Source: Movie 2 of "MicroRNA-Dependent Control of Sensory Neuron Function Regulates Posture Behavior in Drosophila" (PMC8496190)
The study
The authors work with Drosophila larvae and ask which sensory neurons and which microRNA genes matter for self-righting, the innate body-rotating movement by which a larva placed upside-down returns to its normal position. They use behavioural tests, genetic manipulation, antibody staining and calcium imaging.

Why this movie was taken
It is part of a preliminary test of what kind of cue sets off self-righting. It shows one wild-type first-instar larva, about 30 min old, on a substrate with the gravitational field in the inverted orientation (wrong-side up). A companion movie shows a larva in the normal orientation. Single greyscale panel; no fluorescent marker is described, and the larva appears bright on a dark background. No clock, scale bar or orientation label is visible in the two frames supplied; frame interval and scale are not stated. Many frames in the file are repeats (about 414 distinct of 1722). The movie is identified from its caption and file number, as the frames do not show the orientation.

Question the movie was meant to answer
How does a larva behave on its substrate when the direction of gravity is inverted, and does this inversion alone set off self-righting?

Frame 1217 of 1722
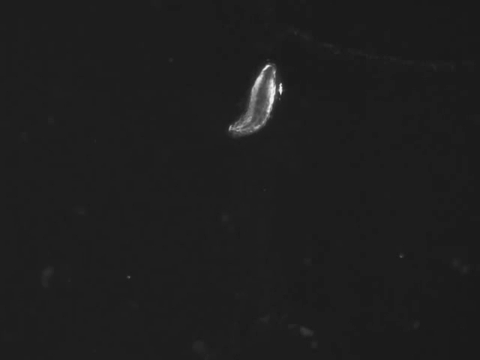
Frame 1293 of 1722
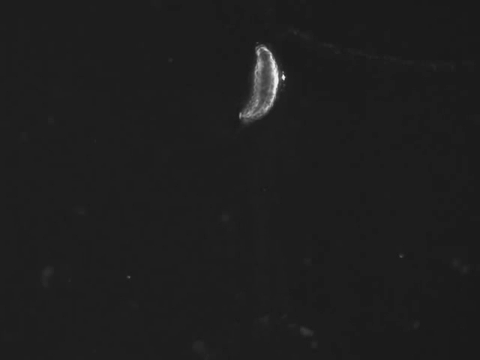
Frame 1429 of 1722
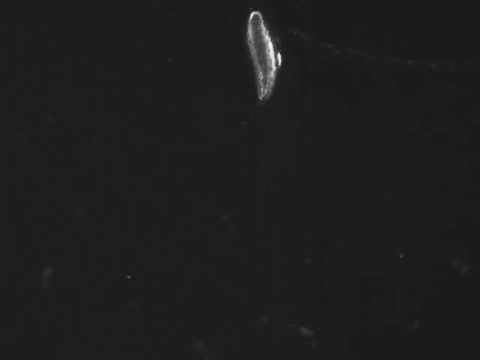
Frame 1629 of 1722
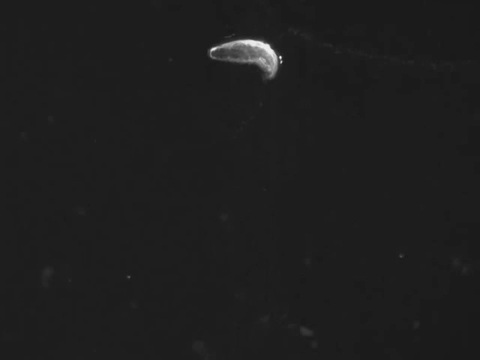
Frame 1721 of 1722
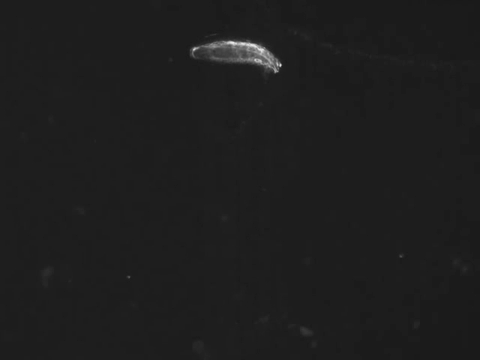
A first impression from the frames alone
The larva appears to leave a faint dotted trail along the path of its tail. Seen in frames: after the larva moves on, a faint row of specks lies behind the rear. It roughly follows the successive tail positions of about 1217-1475 and stays in place when the larva folds and turns away. No such row is evident there in the early frames. A longer dotted line of similar look is present from frame 1, ends near the larva's starting place and seems fainter by the end, so it may be its earlier entry path. Inference: the specks could be fluid droplets, deposited material, or dents made by mouth hooks, denticles or tail. This matters because the main denticle belts are ventral. If the marks are denticle prints, they would be evidence that the belly stayed on the substrate, which is the missing fact in this inversion test. The specks are near the limit of visibility.

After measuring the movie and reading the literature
Newborn fly larvae leave faint tail tracks
In both movies, one larva in inverted and one in normal gravity, a newly hatched fly larva leaves a faint row of specks where its tail end has been, so the track does not tell us which side of the body was on the surface.

What cannot be settled comes first: neither movie shows what the specks are made of or which body side made them, and there is one larva per gravity condition.

The marks themselves are real. Behind the inverted larva, five specks appear one by one as the tail leaves. Contrast at those spots was near zero before and 1.9-6.5 grey levels after, and all five lie within 1 px of the tail path. They do not coincide with the file's two large background jumps.

The larva in normal gravity does the same. Movie 1 has an older dotted line and seven fresh specks along the tail path. Counting every speck on ground vacated by the late window, 12 of 13 across the two movies lie within 4 px of the tail path, which covers only 25-30% of that ground. The exception is 32 px away. An earlier window of the main movie is less clear: 1 of 4 specks is that close, although all four are nearer the tail than the head; the folded frames could not be tracked.

Is it tail or head? My first head measurements in the main movie had the ends swapped early on. After correction, ground touched only by the head holds no specks in either late window, and tail-only ground holds seven; five of 12 trail specks are at least 10 px from any head position. The tail retraces the head, so the other seven say little.

Specks are 2-6 px across on a body about 20 px wide, which does not look like transverse denticle bands. Spacing is shorter than a step in the main movie but close to a step in Movie 1, and specks are not tied to tail pauses; with so few, stepwise printing is open. I infer droplets or residue first, dents by the terminal segment second. Both have known sources: larvae crawl in a water droplet and indent the substrate with the terminal segment, and they leave fatty acids on surfaces.

So the hoped-for use fails. A tail-line speck does not show that the belly was down. The similar tracks are compatible with similar contact in the two larvae but do not test it. The authors' gravity conclusion is neither strengthened nor weakened.

The source text searched and Figures 1-3 do not mention or show tracks, and ten searches of open titles and abstracts found no such visible track (with nine of the ten allowed used). This is a real but ordinary trace of crawling; raw video, oblique light and dye would identify it.

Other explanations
1. Terminal-segment dents. For: on the tail line; tripod indentations are known; Movie 1 mean spacing is close to step length (16.7 against 16.0 px). Against: main spacing is shorter than a step, and specks are not at tail pauses (p=0.74, 0.56, low power). About 33%.
2. Encoder artefact. Against: specks arise one by one, away from the refreshes, in both movies. For: contrasts of 2-7 grey levels sit in blocky background; some weak specks, such as (266,25), may be block texture. About 3% for the whole trail.
3. Debris already on the agar. Against: absent before in 11 of 11 testable trail specks. About 1%.
4. Mouth-hook dents. For: 5 of 12 trail specks are also within 4 px of the head path. Against: 0 specks on head-only ground, 5 of 12 at least 10 px from the head path. The head tip only approximates hook position. About 6%.
5. Ventral denticle-belt prints. For: step-like spacing in Movie 1. Against: specks 2-6 px across in a body about 20 px wide, whereas belts should leave transverse bands; but a belt's midline or the terminal belt could mark alone, so this is disfavoured, not excluded. About 6%.
6. Gut contents released at the rear: cannot be separated from carried fluid.

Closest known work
Nearest: PMC11265794 (opened by passages). Same: larvae crawl within a water droplet and indent the substrate with the terminal segment. Differs: larger larvae on elastomer, live forces; no lasting track in the passages read.
PMC4270068 (opened by passages). Same: crawling larvae leave attractive fatty acids on the substrate, and trails are suggested. Differs: chemistry and behaviour from many third-instar larvae, no visible track of one animal in the passages read.
PMC13600696 (opened by passages): self-righting depends on dorsal contact, and it cites the source paper for gravity; no tracks found.
PMC3549958 (opened by passages): larvae on agar over acrylic glass; no larval tracks in passages returned.
PMC4207523 (abstract) caterpillar trail marking; PMC4244571 (abstract) larval defecation.
Left as new: only the visible, tail-aligned dotted line left by single first-instar larvae, in 2 larvae.

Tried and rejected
Encoder refresh; prior debris; specks at tail pauses (not supported); head-borne marks (disfavoured); fading (mixed). Correction to my first version: the tracker had head and tail swapped before about frame 585 in the main movie, so the main-movie head distances in checks, and the 'head-only' speck at (258,98), were wrong. A check repeats the test with ends swapped back and folded frames 585-685 left out, checked against the frames; (258,98) is then 2 px from the tail path and 29 px from the head path. Never-covered ground in the main movie was not used as background because it contains the old line.

